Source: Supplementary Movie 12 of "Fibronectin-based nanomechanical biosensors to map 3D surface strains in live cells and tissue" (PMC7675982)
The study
The authors make an ultra-thin fluorescent fibronectin mesh (the NMBS), lay it on cells or tissues, and follow how the mesh deforms to measure surface strain.

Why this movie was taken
It applies the mesh to fast movements of living tissue, a dissected Drosophila ovariole (germarium through stage 4) whose muscle sheath contracts. The mesh (Alexa-647 fibronectin, 2 µm lines, 2 µm spacing) is red; nuclei (histone-RFP) are shown in green. The flies also carry moesin-GFP, apparently not displayed here. Spinning-disk confocal 3D stacks at 25 °C; methods say one stack per 1 s, a figure legend says 0.5 Hz. The file has titled sections: the first shows raw fluorescence, the last nuclei tracking with strain mapping. There the mesh is redrawn as segments between nodes, coloured by strain (red tension, blue compression, scale -0.40 to 0.40); red dots are tracked nuclei with gray tails showing recent motion. The clock may restart between sections. Scale bar 5 µm.

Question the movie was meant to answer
How does surface strain vary in place and time on the contracting ovariole, and is it related to nuclear motion?

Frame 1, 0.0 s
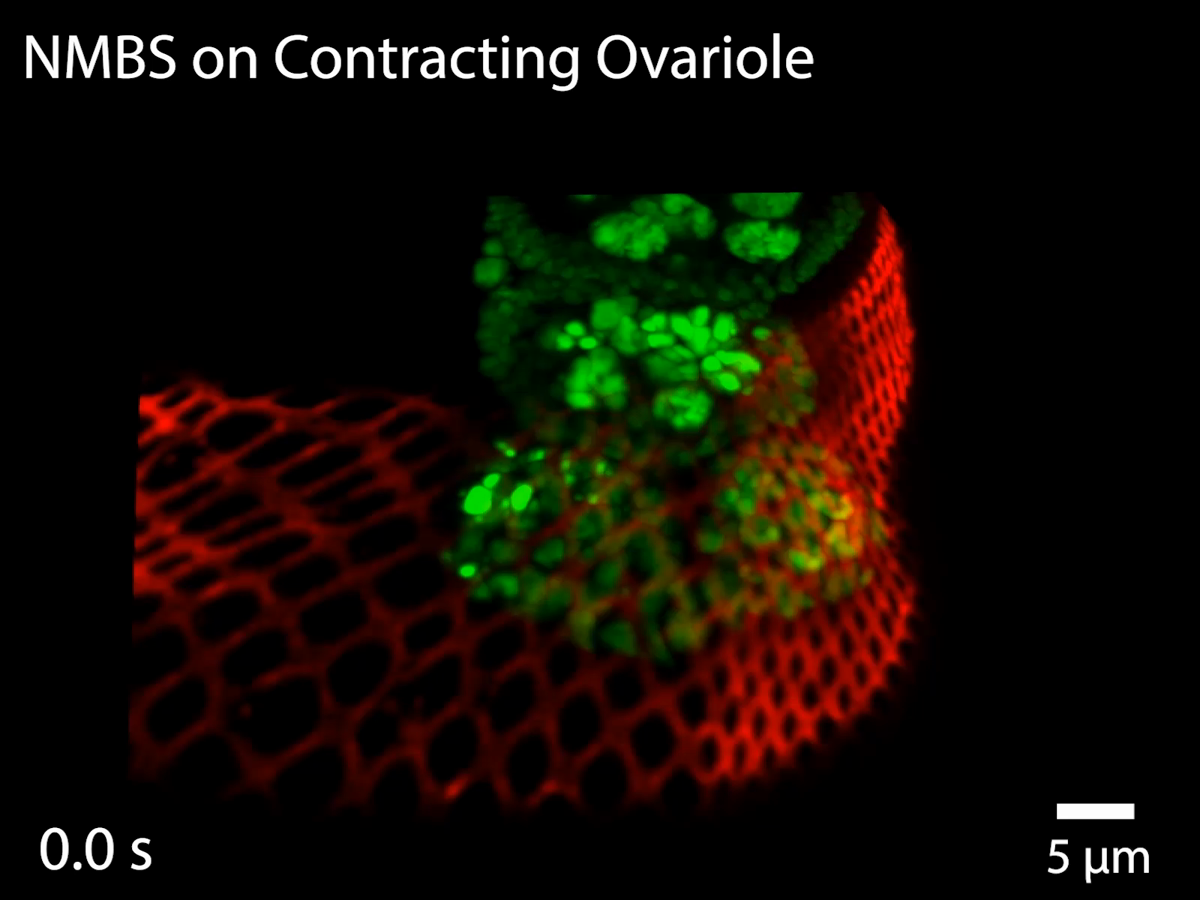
The Drosophila ovariole is a tapering string of developing egg chambers. In each chamber, a thin layer of follicle cells encloses the germline cyst of one oocyte and its nurse cells, which copy their DNA repeatedly without dividing. Histone-RFP separates these tissues: large nuclei with lumpy chromatin, very likely nurse cells, sit inside the older chamber, bordered by a band of small follicle-cell nuclei. A neighbouring cluster of bright, lobed nuclei is probably a younger cyst, and the crowded small nuclei beyond it may be follicle cells or the germarium end.

From other work, each ovariole is wrapped in a sheath of striated muscle whose fibres all run around it, none along it, and it contracts on its own, often irregularly (PMC1526757). The sheath is not evident here, so its action must be inferred from how the fibronectin mesh and the nuclei beneath it move. The experiment asks whether surface stretch and compression follow that deeper motion.

The mesh already drapes around the curved flank, where its openings look narrow and crowded, while they are wide and unevenly elongated away from the nuclei. Some of this reflects draping and oblique viewing, so it need not be muscle-generated strain. One time point cannot tell whether the sheath is relaxed or contracting; this is the reference for what follows.

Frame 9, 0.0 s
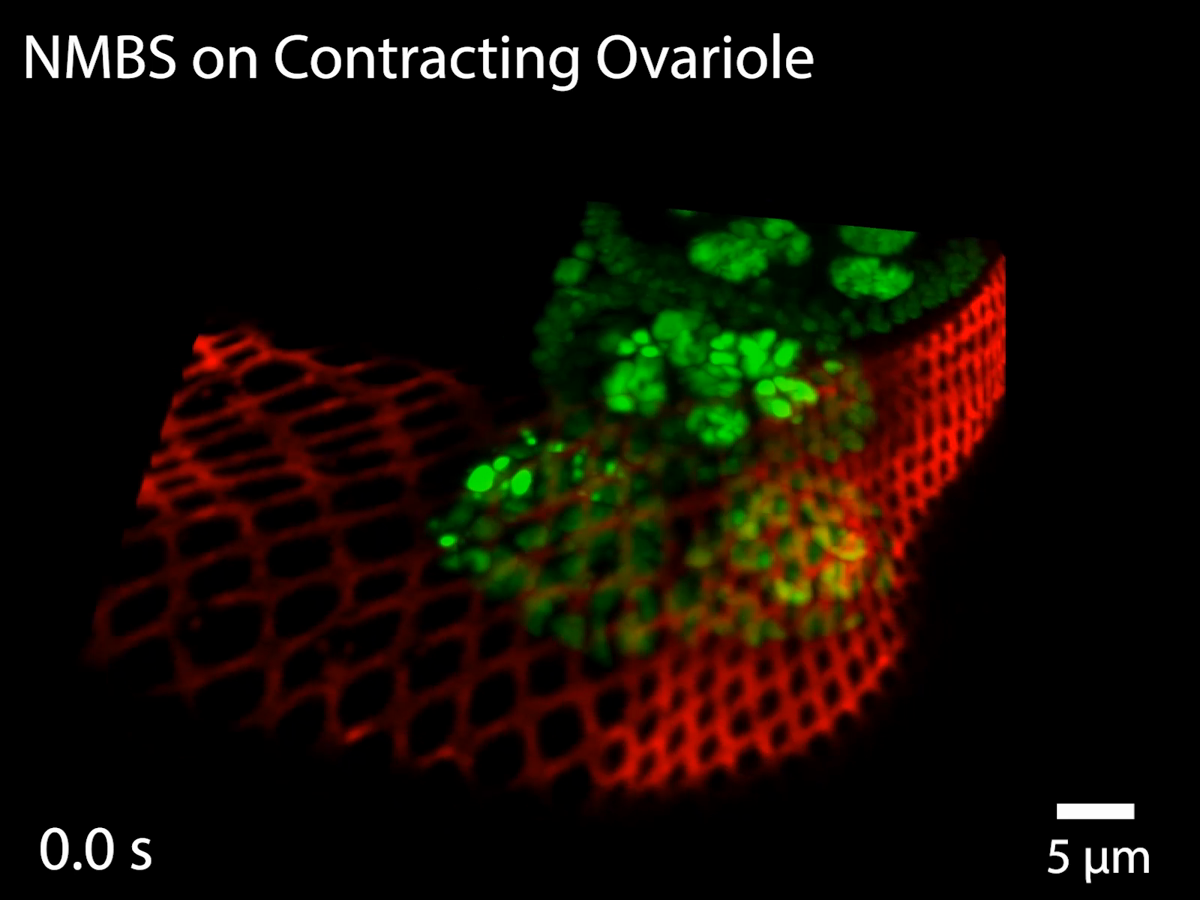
The ovariole has not moved: the clock stays at 0.0 s while the nuclei and mesh turn together as one rigid body, so this is the same instant seen from a new angle. No contraction or strain change can be read from it.

The turn does clarify the anatomy. The older chamber's flank faces us more directly, and its mesh openings look wider and more regular, so much of their earlier narrowness was foreshortening. They still look smaller than those beyond the nuclei, so the mesh was probably stretched unevenly when it was laid down or draped, before any contraction seen here.

The mesh follows the flank inward beside the younger region, then passes over a rounded patch of small, closely spaced nuclei. This patch looks like a follicular epithelium seen face-on, favouring follicle cells over germarium there. Such close draping should let the mesh report surface deformation, although the thin muscle sheath probably lies between it and the follicle cells.

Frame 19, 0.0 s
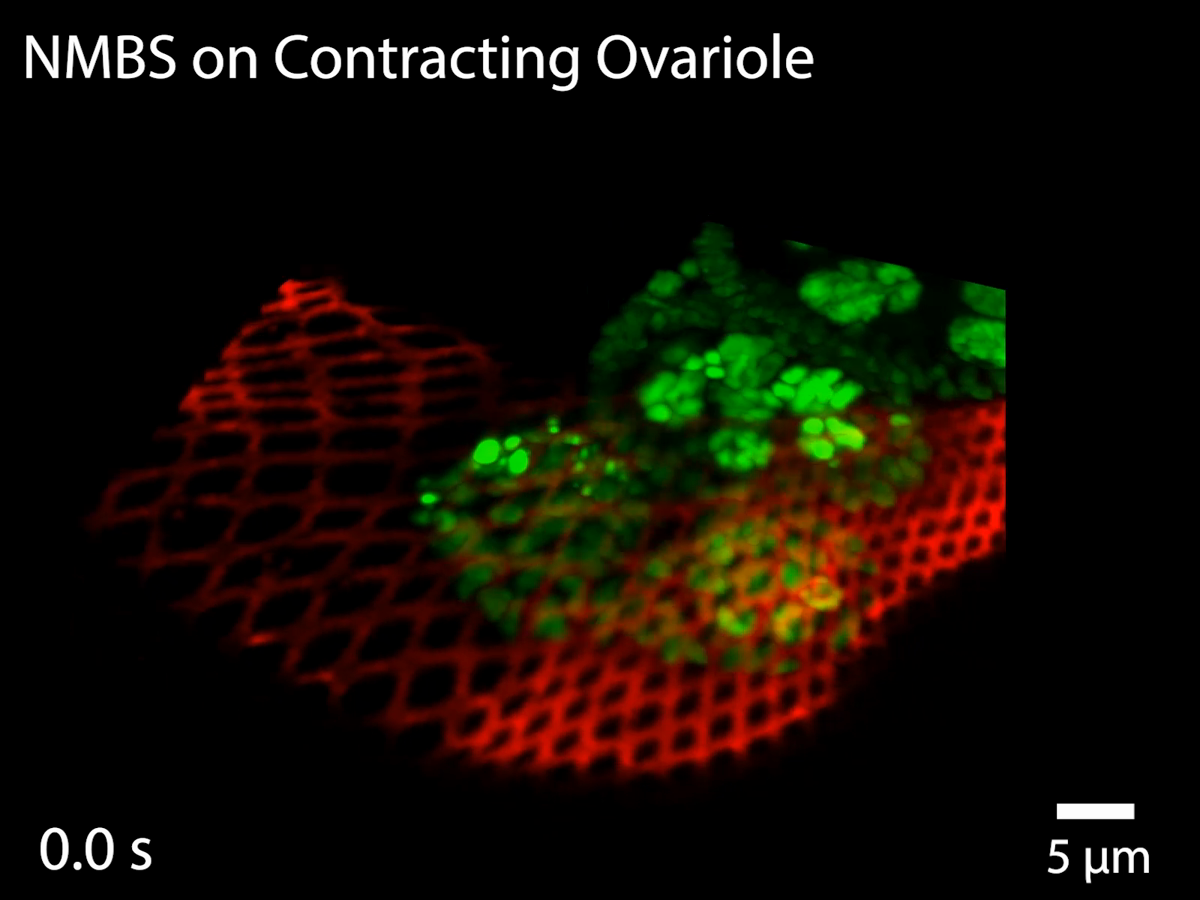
The ovariole is still held at one instant: the clock reads 0.0 s, and nuclei and mesh keep turning together with no movement between them, so neither sheath contraction nor follicle-cell displacement can be read here.

The new angle does refine the mesh's starting state. Small openings run along the older chamber's flank and also continue past the follicle-cell patch into an area without visible nuclei, widening toward the mesh's far end. This corrects my earlier contrast between small openings on the chamber and large ones beyond the nuclei. The mesh was probably spread unevenly during transfer or draping, so opening size alone does not reveal muscle force; change from this baseline will.

Several nuclei in the younger cyst show clustered chromatin lobes. In other work, nurse-cell chromosomes stay compact and polytenic through stage 4, then condense briefly into five blobs, one per major arm, at stage 5 (PMC3820692). Lobed chromatin this early therefore fits endocycling nurse cells, although the lobes alone do not fix the stage.

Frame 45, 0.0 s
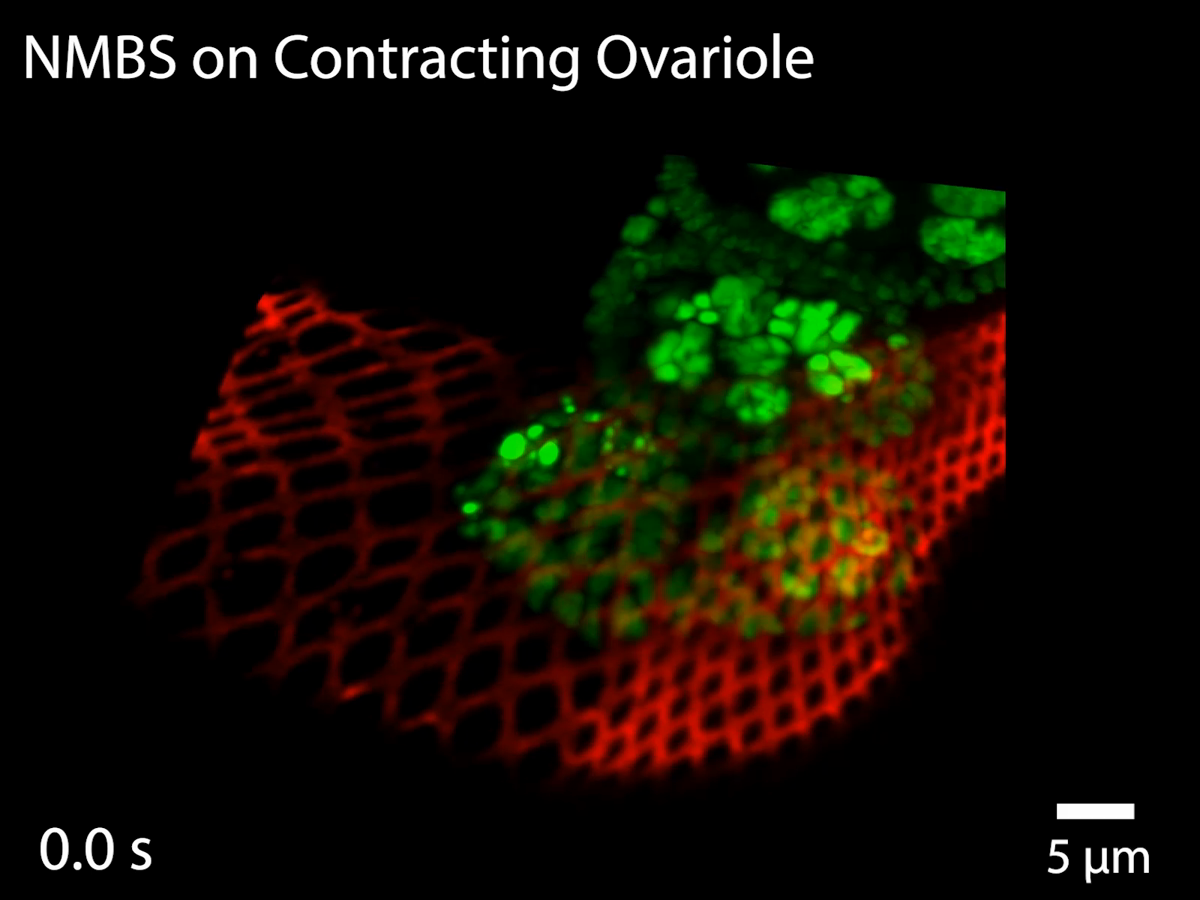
The ovariole is still at its starting instant: the clock stays at 0.0 s, and nuclei and mesh swing one way and back together while keeping the same neighbours. The sheath's state therefore remains unknown, and none of this shift is contraction or strain.

The angle does separate the tissue better. The small nuclei under the mesh form two rounded groups with a shallow gap between them, perhaps two young chambers or two bulges of one, each probably capped by follicle cells. The mesh crosses both groups and the gap, so a later contraction could strain the domes and the junction differently. The large nurse-cell nuclei lie mostly deeper or beyond the mesh, so their motion will relate to surface strain less directly than that of the small nuclei beneath it.

A few compact, very bright chromatin bodies sit at the edge of one group. They may be condensed nuclei of dying cells, but tightly lobed germline chromatin is also possible.

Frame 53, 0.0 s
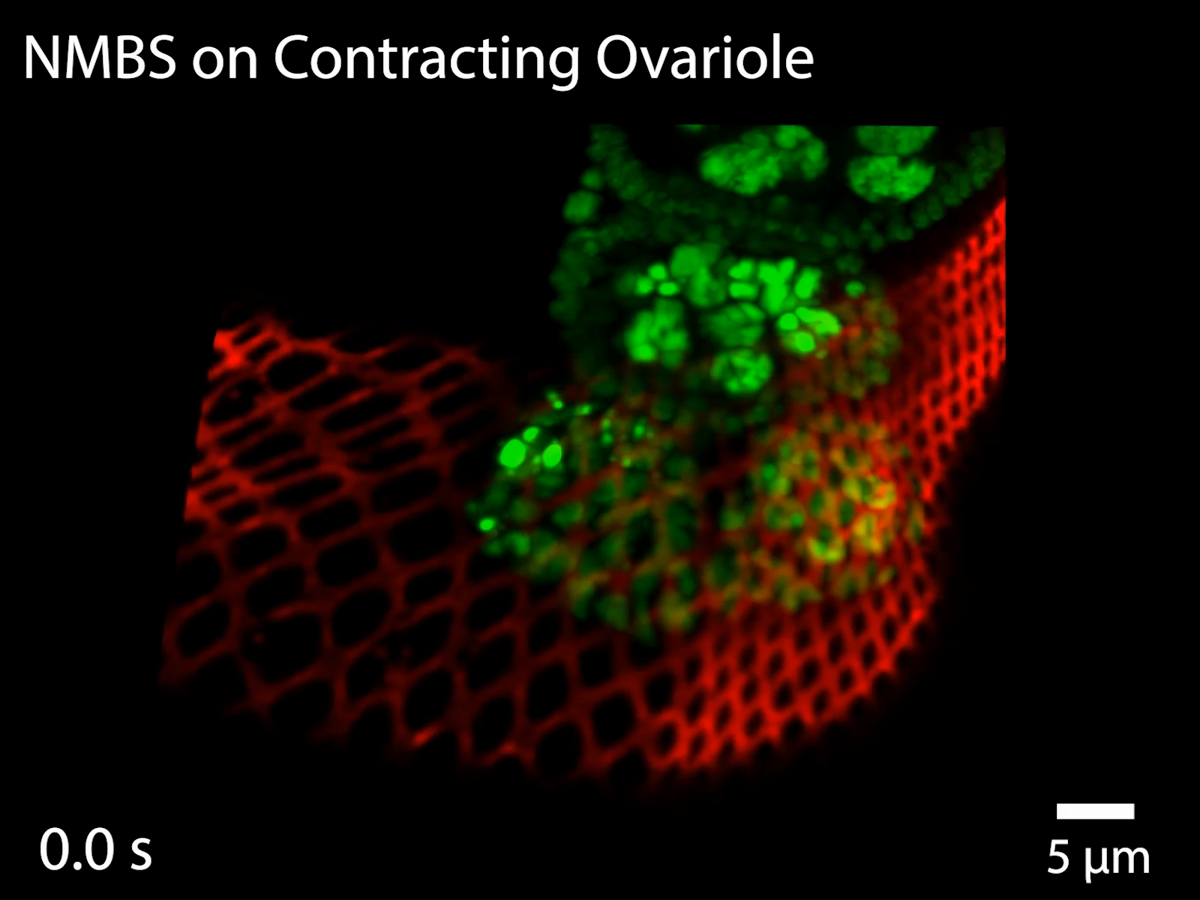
The ovariole is still held at its first instant: nuclei and mesh keep turning together at 0.0 s with no rearrangement among them, so contraction has yet to be shown.

The new angle shows how the chambers are enclosed. The older chamber's follicle cells form a continuous, closely packed row curving around its large nurse-cell nuclei. The lobed nuclei next to it have a fainter rim of small nuclei of their own, which supports a separate younger cyst in its own epithelium. A few isolated nuclei sit just outside the follicle layer near the boundary between these chambers; they could be sheath or stalk cells, but histone alone cannot say.

A dark strip now separates the older chamber's follicle row from the mesh. The unlabelled sheath could occupy it, or the mesh may bridge a space there. I earlier described the mesh as draping this flank, but contact looks closer over the small-nuclei domes, where mesh strain should reflect the tissue more directly.

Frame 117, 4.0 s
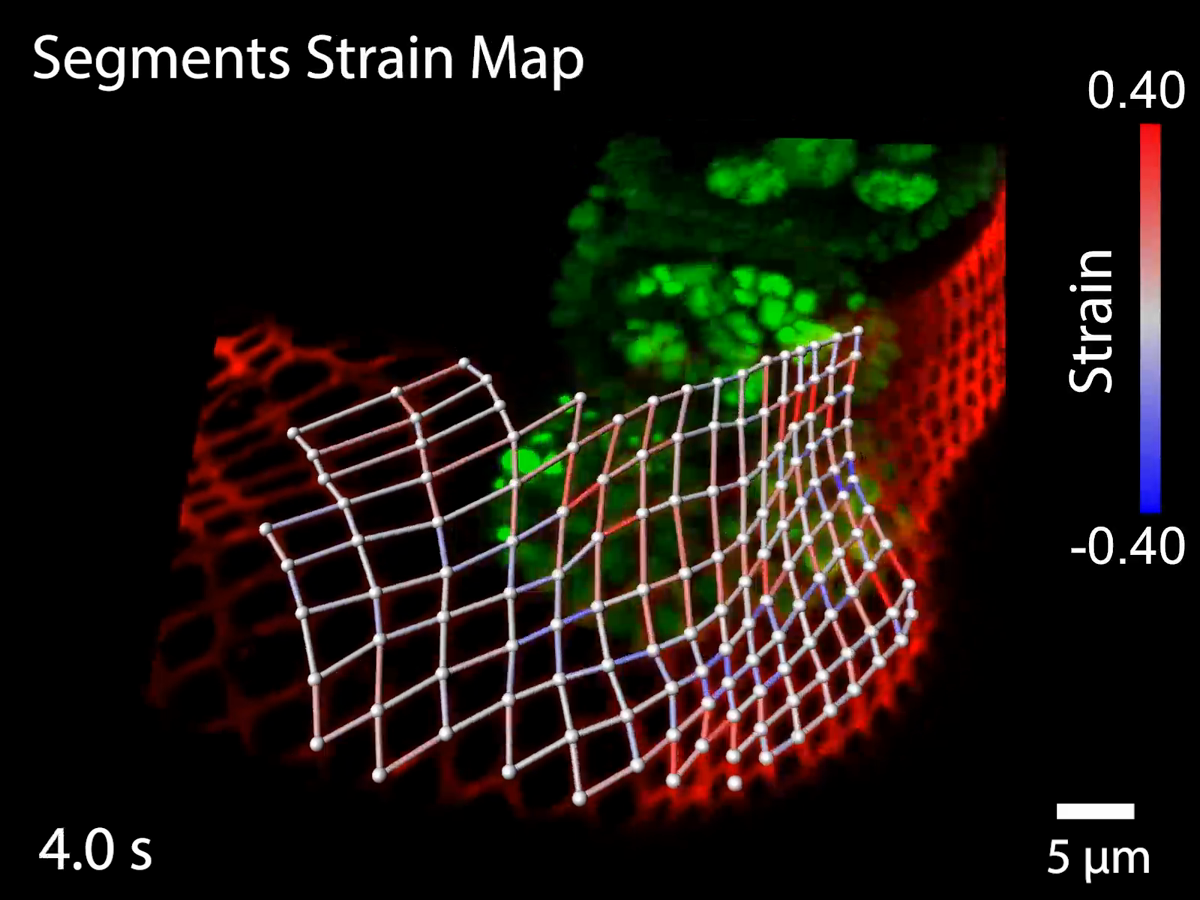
The ovariole's surface has now deformed: by 4.0 s the mesh over it is stretched in many places and shortened in a few, presumably relative to the starting shape. Tension is clearest in segments running toward the older chamber, around the small-nuclei domes and beside the younger cyst. Compression appears in patches along the outer dome and in crosswise segments below the other nuclear group. Where segments of opposite sign meet, the surface is being distorted, not simply expanded.

The chambers themselves have hardly travelled. The younger cyst and the nurse-cell nuclei lie within about 0.3 µm of their 0.0 s positions across the field, while the mesh's outer margin has moved roughly 1.6 µm away from the older chamber and the mesh beyond the nuclei about 1 µm. The stretch therefore probably comes from the outer surface being drawn away from tissue that stayed put. Uneven squeezing by the unlabelled sheath could do this, but nothing here identifies which muscle fibres act. A third nurse-cell nucleus is now more prominent in the older chamber, so that tissue may have shifted in depth.

The mesh beyond the nuclei stays near zero strain, so it was carried more than stretched. No stack is shown between 0.0 and 4.0 s, so the onset and speed of this change are unknown.

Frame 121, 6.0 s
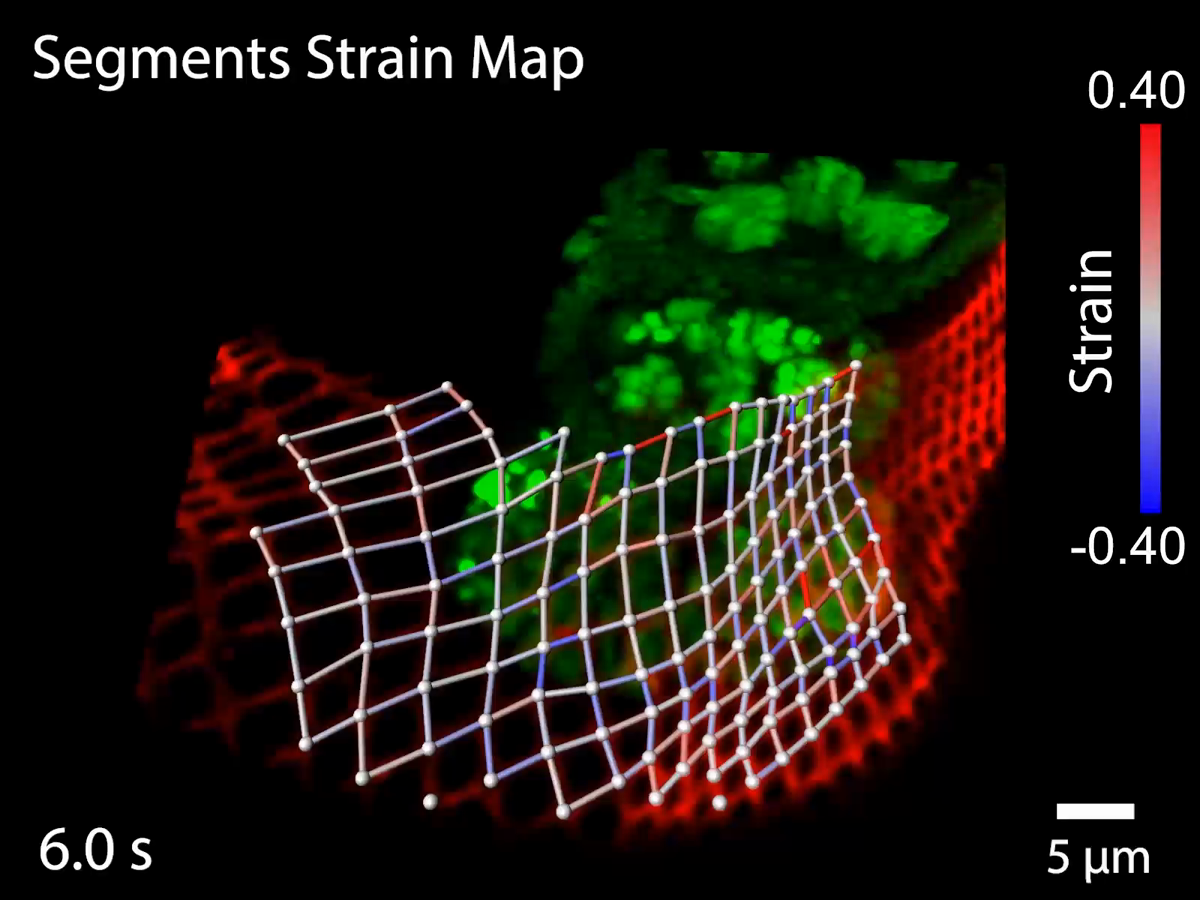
The ovariole surface has changed its deformation pattern within 2 s, as expected from the fast, striated muscle of the sheath. Segments running toward the older chamber were mostly in tension; beside the younger cyst, many are now near zero or compressed. Short tensile links have appeared along the tracked edge crosswise to them, and tension has also emerged on part of the outer dome, next to segments still compressed. This is not simple relaxation to the starting shape: the load has shifted direction and place, probably as different sheath fibres pull or the chambers roll beneath the mesh.

The nuclei moved too. Both chambers and the mesh over them shifted together by roughly 1–2 µm, while the mesh farthest from the nuclei hardly moved, so view rotation cannot explain it all. Shared displacement with local sign reversals suggests that bulk movement and surface strain are related but not equivalent. The larger, smeared nurse-cell nuclei probably reflect a different depth or movement during the stack, not swelling.

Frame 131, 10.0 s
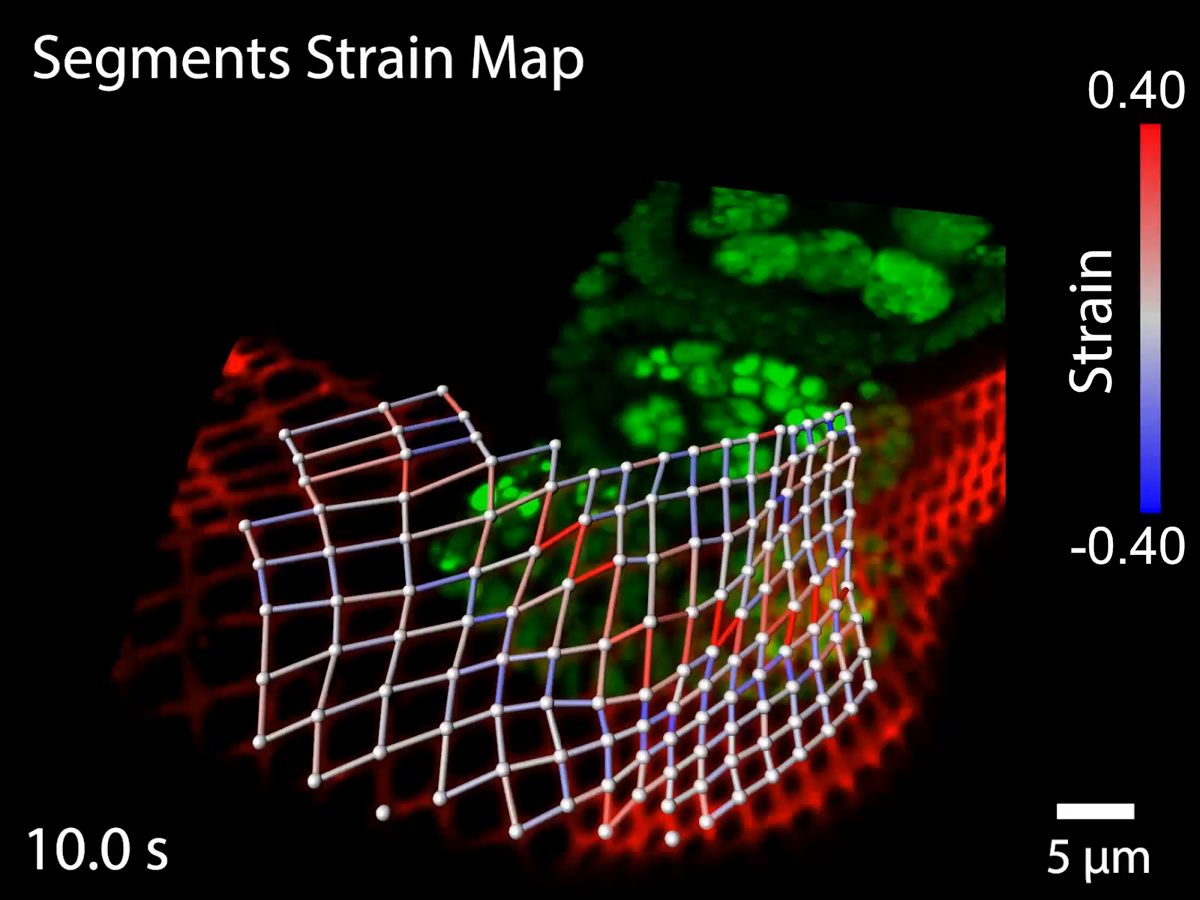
The ovariole first eases further and then strains strongly. By 8.0 s the short tensile links along the tracked edge beside the younger cyst have mostly faded toward neutral, while the dome nearer the mesh's curved side stays tense and compression builds below the domes. By 10.0 s a band of strong tension crosses both small-nuclei domes, mainly in segments running toward the older chamber, with compression just below it, farther from that chamber.

The younger cyst drifts about 0.8 µm farther from the older-chamber side by 8.0 s, then comes back by about 0.7 µm by 10.0 s. The mesh edge beside it also moves toward the older chamber by roughly 1 µm, while the outer margin hardly moves. The band is therefore probably stretched because surface nearer the older chamber returned and the surface beyond it lagged behind. Because many neighbouring segments agree, it is unlikely to be tracking noise, but 2 s sampling cannot show how it formed or give a rhythm.

The nurse-cell nuclei look compact again and the younger cyst's chromatin lobes separate clearly, supporting blur or a depth change rather than swelling. Weak strain of both signs also appears in the mesh beyond the nuclei, either transmitted through the mesh or measurement noise.

